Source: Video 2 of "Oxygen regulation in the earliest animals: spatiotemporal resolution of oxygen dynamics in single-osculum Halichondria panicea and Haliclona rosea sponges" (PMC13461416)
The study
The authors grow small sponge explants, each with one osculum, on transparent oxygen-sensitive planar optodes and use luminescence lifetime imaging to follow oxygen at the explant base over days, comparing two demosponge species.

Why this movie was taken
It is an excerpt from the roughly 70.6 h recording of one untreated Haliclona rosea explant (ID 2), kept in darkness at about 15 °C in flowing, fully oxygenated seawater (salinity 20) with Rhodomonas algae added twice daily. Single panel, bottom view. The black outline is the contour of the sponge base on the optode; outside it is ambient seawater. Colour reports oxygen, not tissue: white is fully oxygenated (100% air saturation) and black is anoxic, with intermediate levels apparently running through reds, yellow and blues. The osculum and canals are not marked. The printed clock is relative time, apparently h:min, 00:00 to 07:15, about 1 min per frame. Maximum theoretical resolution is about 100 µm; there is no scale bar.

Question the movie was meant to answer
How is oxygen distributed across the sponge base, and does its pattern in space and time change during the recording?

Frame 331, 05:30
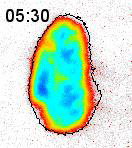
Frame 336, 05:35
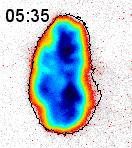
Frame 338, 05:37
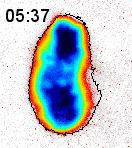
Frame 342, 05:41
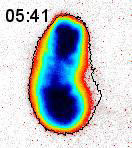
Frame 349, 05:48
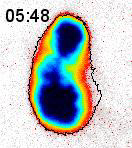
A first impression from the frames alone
The same waist site keeps regaining or retaining oxygen during the arrest, suggesting a fixed inlet. Seen: a small oxygenated hole is spared here at 05:23. A better-oxygenated patch sits within a small fraction of the body width of that place at 05:37, and again as an island at 06:23-06:25. Between these times, the inner tips of the tongues from the indented flank at 05:48, 05:58-06:04 and 06:10-06:17 end at nearly the same place. The notes treat these as separate events. Inference: their recurrence at one site suggests a fixed structure, such as a canal opening onto the base, a vertical canal below the osculum, or a water-filled lacuna. The tongues may then be flow between this site and the margin. It is not visible at every time (at 05:30 the best-oxygenated spot lies nearby, not exactly here), so supply through it would be intermittent. Thin or absent tissue at the waist could also make it recur.

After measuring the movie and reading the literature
Sponge's waist keeps oxygen, but no fixed inlet
In one oxygen-loss event of one small sponge, part of the waist kept more oxygen on average than almost all tissue equally far from the edge, but it also nearly ran out once and was a low-oxygen spot in earlier events, so a permanent inlet is not shown.

The tests that would settle this cannot be run: a second whole-body arrest as a movie, and registration to osculum, canals or tissue thickness. What follows is one arrest in one Haliclona rosea explant.

During this arrest the sponge does not become uniformly anoxic. Two dark lobes form, separated by a waist that gains and loses oxygen. The first reader proposed a fixed inlet at one point in it.

Part of the observation holds. Faint islands appear within 6 pixels of the site in 16 of 87 frames, at 05:22-05:25 and again from 06:21. The right-flank tongue ends there at 05:48-05:58, and the strongest interior gain at 05:45-05:47 is there. Averaged over the arrest, the site has more oxygen than 98% of places equally deep in the sponge. This favours a local cause.

Other parts do not hold. The distinct island at 05:37 is 13-16 pixels away, at a second locus that has islands in 11 of 87 frames. By 06:10-06:18 the tongue has withdrawn and the supposed inlet falls to about 10% air saturation. Total regained oxygen is unremarkable there (rank 0.80), and whether peak gains cluster there depends on the colour table: 3 of 77 or 5 of 74.

An always-open inlet is contradicted. Three hours earlier a travelling low-oxygen spot lies on the site, and in Video 3 the same place is depleted. Video 1's wave does not reach it. Thus 0 of 2 other movies support it, although neither contains an arrest. An intermittent inlet, or thin tissue, remains possible.

I favour patchy ventilation of a waist between two lobes. Oxygen mostly declines from the right margin inward, so much of the pattern is tongues rather than isolated sources. Yet twice the interior rose 10-16% while the nearby margin hardly changed or fell, and diffusion with uniform respiration predicts one minimum, not two. Local flow or reduced consumption is therefore likely; which of these, and through what structure, is untested.

The source paper already plots the essential spatial fact. Figure 3A shows two anoxic areas with a narrow neck and spared right waist; Figure 1A shows the arrest as one of two large events. The text names two anoxic areas, calls the event synchronous and suggests local canal contraction. It does not follow the waist through time. What is added is modest: the arrest is internally uneven and partly re-oxygenated more than once.

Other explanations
(1) Fixed local structure (canal mouth, sub-oscular canal, lacuna), supplying only at times: about 15%. For: depth-matched retention rank 0.98; islands in 16/87 frames; two interior-first rises. Gain peaks within 6 px: 3 of 77 (met or exceeded by 14% of depth-matched centres) with one table, 5 of 74 (3.4%) with the other, so the clustering test is inconclusive and depends on the table. Against: a low-oxygen spot covers the site at 02:26-02:32 (minimum 77.6% at x70,y64; 83% at x67,y66); depletion in Video 3; about 10% AS in mid-arrest; a second locus in 11/87 frames; summed gain only rank 0.80. An always-open inlet is contradicted.
(2) Thin tissue or low consumption at the waist: about 15%. For: retention rank 0.98, two-lobe pattern, and the spared right waist in Figure 3A over 70.6 h. Against as sole cause: 20-50% AS swings within tens of minutes. Thickness not measured.
(3) Diffusion from the indented outline alone: about 5%. Poisson gives one lobe; nearby margin did not rise with the interior.
(4) Colour-table or compression artefact: about 5%. Islands persist with the second table, but it shares the same compressed pixels, so the 1.5-2.5% islands could still be affected; the burst and lobes could not.

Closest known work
PMC13461416 (opened; nearest): same explant and event; already plots two anoxic lobes with a spared neck and proposes localised canal contraction. Left as new: the minute-by-minute waist dynamics, interior-first rises and depth-matched retention, in one event. PMC10507823 (opened by keyword): Halichondria respiration and modules; no oxygen maps. It cites Kumala et al. 2021 (planar optodes, Halichondria), not found by search and not read. PMC4237394 (opened by keyword): Tethya canal and lacuna anatomy, local contraction waves; no oxygen. PMC11058627 (title and abstract opening only): single-osculum Halichondria filtration and respiration; no oxygen maps in what was seen.

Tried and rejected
Enclosed maxima in single frames (5% prominence) and 3-frame means (1.5%); depth-matched residuals; gain maps; burst counts; Poisson null; second colour table; depth-matched null for gain peaks. The earlier area-based statement of no gain clustering (3 of 84) was replaced by the depth-matched test, which is inconclusive. A random-placement test put islands closer together than chance (p 0.003-0.03, n=6); it was post hoc, driven largely by the second locus, and is not relied on. The depth-matched ranks are also for a site chosen beforehand from the same movie. Automatic Video 3 mask failed; the main outline was used, as 359 of 359 outline pixels overlap.

